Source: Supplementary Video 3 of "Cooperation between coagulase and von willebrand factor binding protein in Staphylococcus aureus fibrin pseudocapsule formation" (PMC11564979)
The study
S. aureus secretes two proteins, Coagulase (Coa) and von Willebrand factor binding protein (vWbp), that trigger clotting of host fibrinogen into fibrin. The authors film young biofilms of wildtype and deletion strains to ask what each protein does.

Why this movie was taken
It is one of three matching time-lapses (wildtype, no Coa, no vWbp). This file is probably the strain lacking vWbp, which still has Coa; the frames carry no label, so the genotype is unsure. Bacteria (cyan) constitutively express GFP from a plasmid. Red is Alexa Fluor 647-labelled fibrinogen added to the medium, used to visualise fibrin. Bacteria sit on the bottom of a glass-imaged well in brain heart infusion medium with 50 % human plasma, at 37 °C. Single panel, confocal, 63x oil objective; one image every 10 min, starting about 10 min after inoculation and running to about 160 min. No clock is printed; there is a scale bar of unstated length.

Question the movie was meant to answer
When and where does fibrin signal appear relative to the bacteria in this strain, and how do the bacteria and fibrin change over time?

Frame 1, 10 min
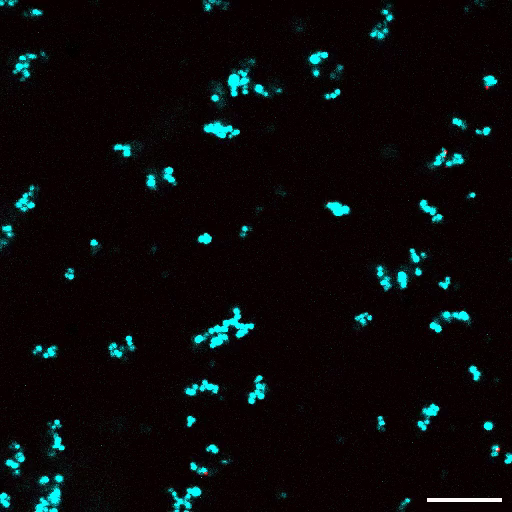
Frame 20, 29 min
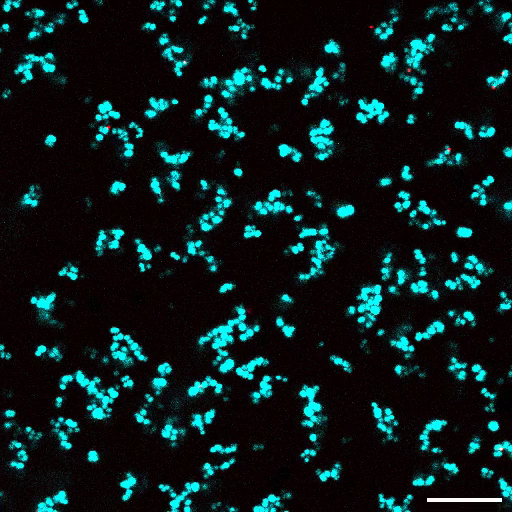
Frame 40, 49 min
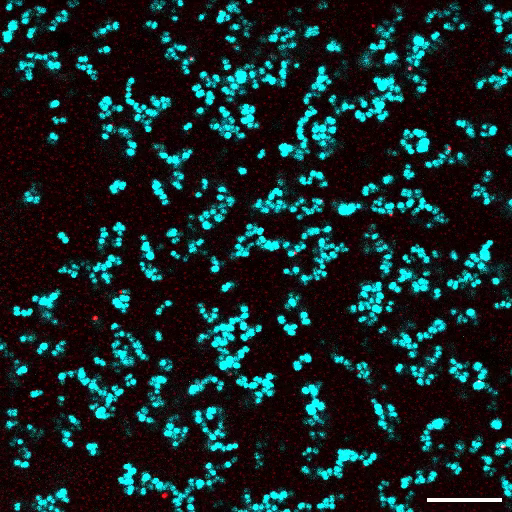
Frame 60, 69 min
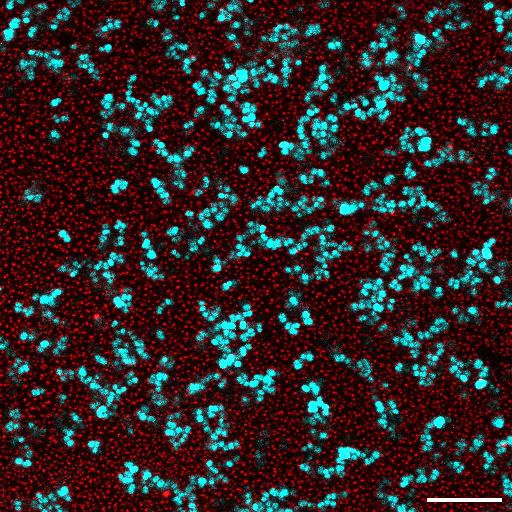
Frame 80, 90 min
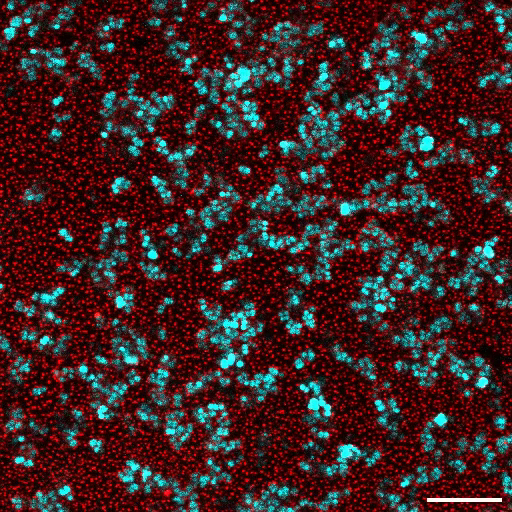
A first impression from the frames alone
Bacterial recruitment and loss stop as the plasma apparently gels, fixing the founding population. Seen: whole clusters land and a few leave up to about 49 min. Fibrinogen-labelled dots then appear over all open ground in one imaging step. By about 60 min arrivals and losses are absent, and unlabelled bodies that had moved keep fixed places. An exhausted supply of settling cells would explain the end of arrivals but not the end of losses or the pinned bodies. Inference: coagulase-driven gelation ends the planktonic recruitment phase, so clot timing would set how many founders the biofilm has and where they sit. The background asks where fibrin goes, not whether clotting gates colonisation.

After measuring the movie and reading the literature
Staph cells stop landing as plasma clots
In all three movies of young staphylococcal films in plasma (one per strain), bacterial clumps land and shift on the glass for the first 40 to 60 minutes and then nearly stop; in two of the three the stop coincides with a fixed fibrin mesh on the open glass, but in the third it comes 20 minutes or more before that mesh is clear, and the cause is untested.

First, what is missing: no tracer beads, no non-clotting time-lapse and one field per strain, so the cause is untested. One available test, the strain lacking vWbp, went against a simple version.

Bacteria settling from half-strength plasma do not arrive for the whole movie. In this one, probably the strain lacking Coa rather than vWbp (it matches that row of Fig 2a), clumps land for about 40 to 50 minutes and then stop. The file holds only 16 real images, ten minutes apart. New clusters far from any earlier cell numbered 47, 21, 13, 5, then none. Real arrivals pasted into later images were nearly always recovered at full brightness, though small dim ones were mostly missed. Corrected for shrinking free ground, the rate was already falling before the mesh, so the stop is not clearly abrupt.

Departures and shuffling run down too. Cell area with no cell nearby in the next image falls from 6% to zero and local patterns nearly freeze. A fine red texture appears on open glass at 50 min and keeps its positions from then on (correlation 0.02 before, 0.82 then 0.94 after). Four of four dark bodies then stay put, against 2 of 24 earlier, but in the other movies one body each was fixed from the start.

The wildtype repeats this ten minutes earlier, mesh and last arrivals both by 40 min, with a few late apparent losses at a higher threshold. The strain lacking vWbp does not fit: landing declines from 30 min and is largely over by 60, yet dots on open glass become clear only at about 80-90 min. It also shows a few apparent arrivals and losses at 80-100 min, perhaps refocus. So the stop is seen in 3 of 3 movies, its coincidence with the mesh in 2 of 3.

Clot-related arrest is my leading inference, at about 50%. Exhaustion of fast-sinking clumps is the main rival, at about 30%. The non-clotting double mutant has a denser layer at 160 min, weak evidence from one bright projection. That clot time sets founder number is not supported: the strain stopping last has the fewest cells, having begun with fewest. If this is Δcoa, the trigger would be vWbp.

The paper reports the fibrin lag and strain timing but, in the parts read, not an end to recruitment. Immobilisation in clots is known. Seven searches found no report of such a recruitment window. It is a modest new case.

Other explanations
1. Supply of fast-sinking clumps runs out (about 30%): for, rates per free area fall before the mesh in 2 of 3 movies, same inoculum density; against, stop times differ by strain, small arrivals stop too, and it does not by itself explain the end of shuffling. 2. Settled cells become stuck by adhesion or cell-bound fibrin, separately from the end of supply (about 15%, can combine with 1): for, ΔvWbp rings form at 50-60 min before the open mesh, and some bodies are fixed from the start; against, needs two coincident causes. 3. Detection artefact from dimming, crowding or display (about 5%): against, planted arrivals found at full brightness; for, small arrivals at 60% brightness are mostly missed in the main movie and half missed in ΔvWbp. Autofocus changes may account for the ΔvWbp jump at 80-90 min (median patch correlation 0.87).

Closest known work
Nearest opened: PMC11792473 (passages): group A Streptococcus held immobile in thrombin-made fibrin clots, imaged every 10 min; same entrapment idea, another species, added thrombin, no surface recruitment. What is left as new is only the landing and movement time course on glass and its timing against fibrin. PMC11564979 (source, opened): same movies, fibrin timing; no landing or loss rates. PMC3197598 (passages): Coa, vWbp and ClfA agglutinate S. aureus in plasma; same enzymes, no landing kinetics in the passages seen. PMC3257306 (passages): Coa and vWbp fibrin barriers around microcolonies; cells start fixed in collagen gel, so recruitment cannot be asked. PMC10311078 (passages): same group, coagulase location in plasma biofilms, no fibrin in the double mutant; no recruitment in passages seen. PMC6933771 (search listing only): structure and mechanics of staphylocoagulase clots. PMC9122948 (search listing only): founder density and position shape colony biofilms; no clotting.

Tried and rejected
Duplicate frames as extra evidence (rejected: 16 real images). A first planted-arrival test gave 0 detections in some images; this was a fault in my comparison (baseline lacked the size filter), corrected in a check. Dark-void persistence as a strong test (rejected: few bodies, mesh gaps mimic bodies, some fixed before any clot). Abrupt stop as proof against exhaustion (withdrawn: the rate per free area falls earlier). Visible open-ground mesh as common trigger for all strains (rejected by ΔvWbp). Clot timing as setter of founder number (not supported).

